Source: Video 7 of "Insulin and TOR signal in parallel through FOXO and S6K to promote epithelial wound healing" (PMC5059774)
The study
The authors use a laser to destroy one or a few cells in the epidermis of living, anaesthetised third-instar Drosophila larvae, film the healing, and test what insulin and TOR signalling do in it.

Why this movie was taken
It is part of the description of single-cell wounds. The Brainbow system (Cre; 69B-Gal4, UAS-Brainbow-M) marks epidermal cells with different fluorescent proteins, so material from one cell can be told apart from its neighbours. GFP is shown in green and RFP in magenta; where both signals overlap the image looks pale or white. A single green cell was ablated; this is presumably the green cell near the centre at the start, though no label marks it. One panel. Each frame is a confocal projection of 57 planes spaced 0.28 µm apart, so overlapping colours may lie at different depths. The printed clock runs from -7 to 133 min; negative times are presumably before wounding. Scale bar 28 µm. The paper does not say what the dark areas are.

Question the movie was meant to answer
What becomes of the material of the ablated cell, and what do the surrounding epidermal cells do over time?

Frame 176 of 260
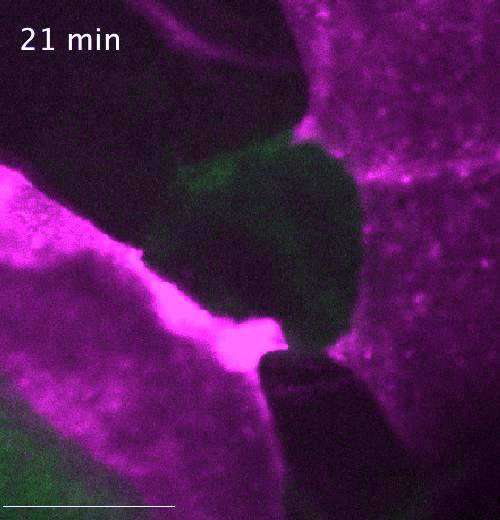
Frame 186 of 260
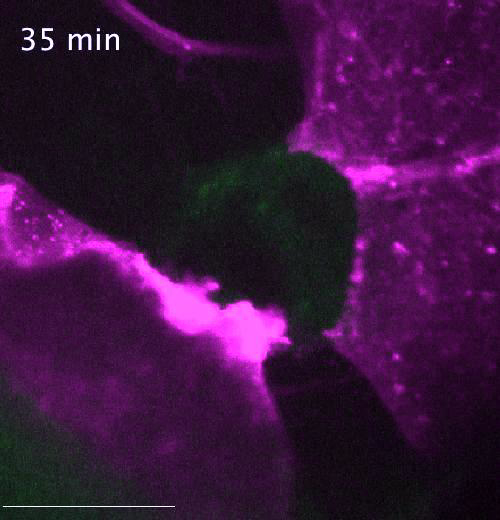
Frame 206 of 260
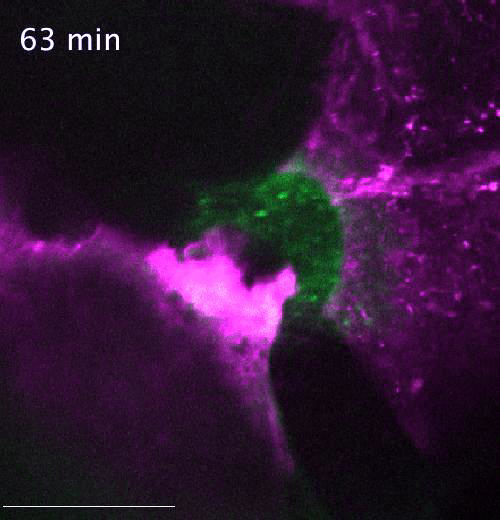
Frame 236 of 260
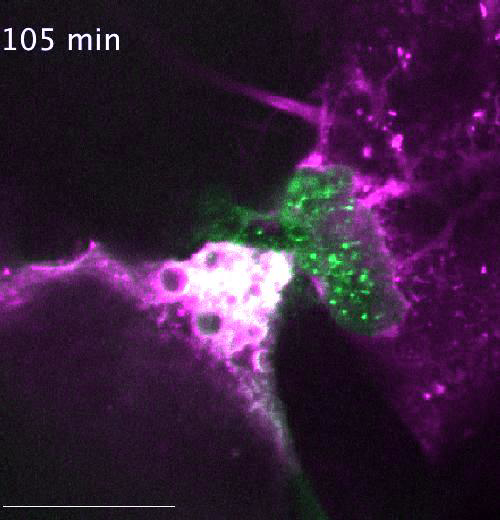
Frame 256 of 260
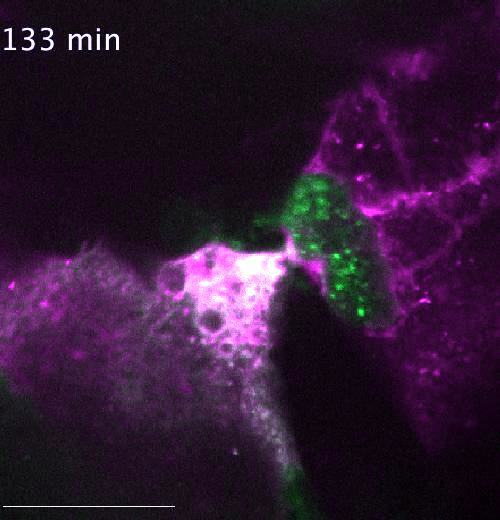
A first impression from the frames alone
The dead cell's remains become a sharply walled, RFP-poor pocket that shrinks as one body. Seen: from 84-91 min GFP granules and diffuse GFP fill a smooth-edged body with an RFP rim and little RFP inside. It holds two clusters of puncta and contracts without scattering. Inference: in this plane the opposite cells' material is pushed aside, so the remains may be a sealed extracellular pocket, perhaps between the epidermis and the cuticle or basement membrane, or one very large shared engulfment cup. Either would be a way of handling a dead cell different from uptake as many small phagosomes.

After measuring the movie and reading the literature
Dead cell's remains form a compact patch
In one filmed wound in a fly larva's skin, remains of the killed cell form a compact patch that, in the single optical slice shown, contains little of the neighbouring cells' red marker; the movie cannot show whether the neighbours have swallowed it or only moved past it.

Whether the killed cell's remains here are inside or outside its neighbours cannot be decided. The tests that would settle it, orthogonal sections of this stack and a membrane or inside/outside marker, cannot be run on one plane and one projection of a single wound.

What is seen is narrower. From 84 min the remains form a smooth-edged green patch with a red rim. Red signal inside it, relative to the same cell outside, is below 0.55 at 8 of 8 later points, after exceeding 0.9 at 6 of 6 points from 42 to 77 min. The patch loses 28-35% of its area by 133 min, but it also dims. The red gap does not pass through the full depth: in the projection 6 of 6 usable points keep 0.41-0.96 of the neighbouring red signal. The two clusters meet at the junction between the red cells in the projection, at 7 of 7 points from 91 min, but in the plane a clear red line separates them at only 2 of 6. One pocket or two is therefore open.

Before wounding, the green cell already overlapped its red neighbour by about 7 µm. By 77 min the red front had moved inward further than the green edge in 5 of 5 row bands. So green over red is not by itself evidence of uptake. I lean towards debris that the red cells passed roughly in place (45%). Nuclear debris in another single-cell wound moved only about 2 µm over 104 min.

Several measurements weaken this. The green edge and the diffuse green outside the front moved in and out between 28 and 84 min, and drift before 42 min is uncorrected. The late patch lies wholly inside the cell's old footprint, but so do copies of it moved 20 px (98-100% overlap), so I no longer use that. In the source's Fig. 1a cross-sections of another wound, nuclear debris sits amid green membrane signal by 100-118 min, as engulfment would also give. Engulfment cups (25%), small phagosomes (13%) and a depth shift (12%) remain.

Fig. 3b of the source puts its arrows on this patch and calls it engulfed, citing colocalisation in the single plane; at 133 min that plane shows little red inside. This questions that panel's evidence, not engulfment itself.

Galko and Krasnow (2004) already showed by electron microscopy that healing larval epidermis leaves debris outside the new cuticle or beneath itself, and later engulfs some. What is left as new is a live view of one marked dead cell, in one wound.

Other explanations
1. Large indentation or engulfment cup in each red cell (25%). For: RFP rim; GFP dip on the junction in the projection, 7 of 7 points; Fig. 1a xz late. Against: GFP bridge across the notch; no cup closure seen. Needed: orthogonal sections.
2. Many small phagosomes in RFP cytoplasm, the source's reading (13%). For: puncta; full RFP in the plane at 42-77 min with puncta over it; outer GFP rising at 28-56 min. Against: RFP between late puncta near background. Red is higher on puncta than between at 5 of 5 points (e.g. 42 v 30), but blue too; display crosstalk can explain it.
3. Depth shift alone exposes a layer at 84-91 min (12%), and probably contributes. For: RFP ratio 1.39 to 0.47 in one step. Against: left-cell RFP in the plane steady (36, 36, 39); GFP also rises in the projection.
4. Remainder (5%): hemocytes, fusion or leakage; unmarked here and untested.

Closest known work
Nearest: PMC479041 (Galko & Krasnow 2004; opened, passages). Same: larval epidermis spreads past debris, most ends outside the new cuticle, some is left beneath and later engulfed or degraded; a process engulfs debris basally at 24 h. Left as new: only a live view of one colour-marked dead cell over 133 min, with the RFP-poor slice and pre-wound overlap.
PMC6352908 (opened, passages): review; plasmatocytes help clear debris.
PMC13597085 (opened, passages): pupal syncytia; no debris pocket in passages found.
PMC4728319 (abstract only): ovary epithelium engulfs dead cells.
PMC5059774: source, opened.

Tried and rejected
Footprint overlap (100%) dropped as evidence: shifts of 10-20 px pass too. First mask included the open wound. A check projection ratios and plane/projection correlations: wrong offset. A check plane entries at -7 and 0 min mislabelled; RFP fronts after 84 min unreliable there and in a check. Drift: phase correlation in the lower-left corner and the dark-cell border failed. The lower-left cell border found on the plane's diagonal is steady (13-14 px) at 42-133 min, but earlier points latched on another edge (73-79), so drift from -7 to 42 min is uncorrected. GFP-RFP pixel correlation changed sign (-0.47 to +0.25). Puncta count in the outer box had no clear trend (7-20). s7 shows dark holes but cannot identify dead-cell material.

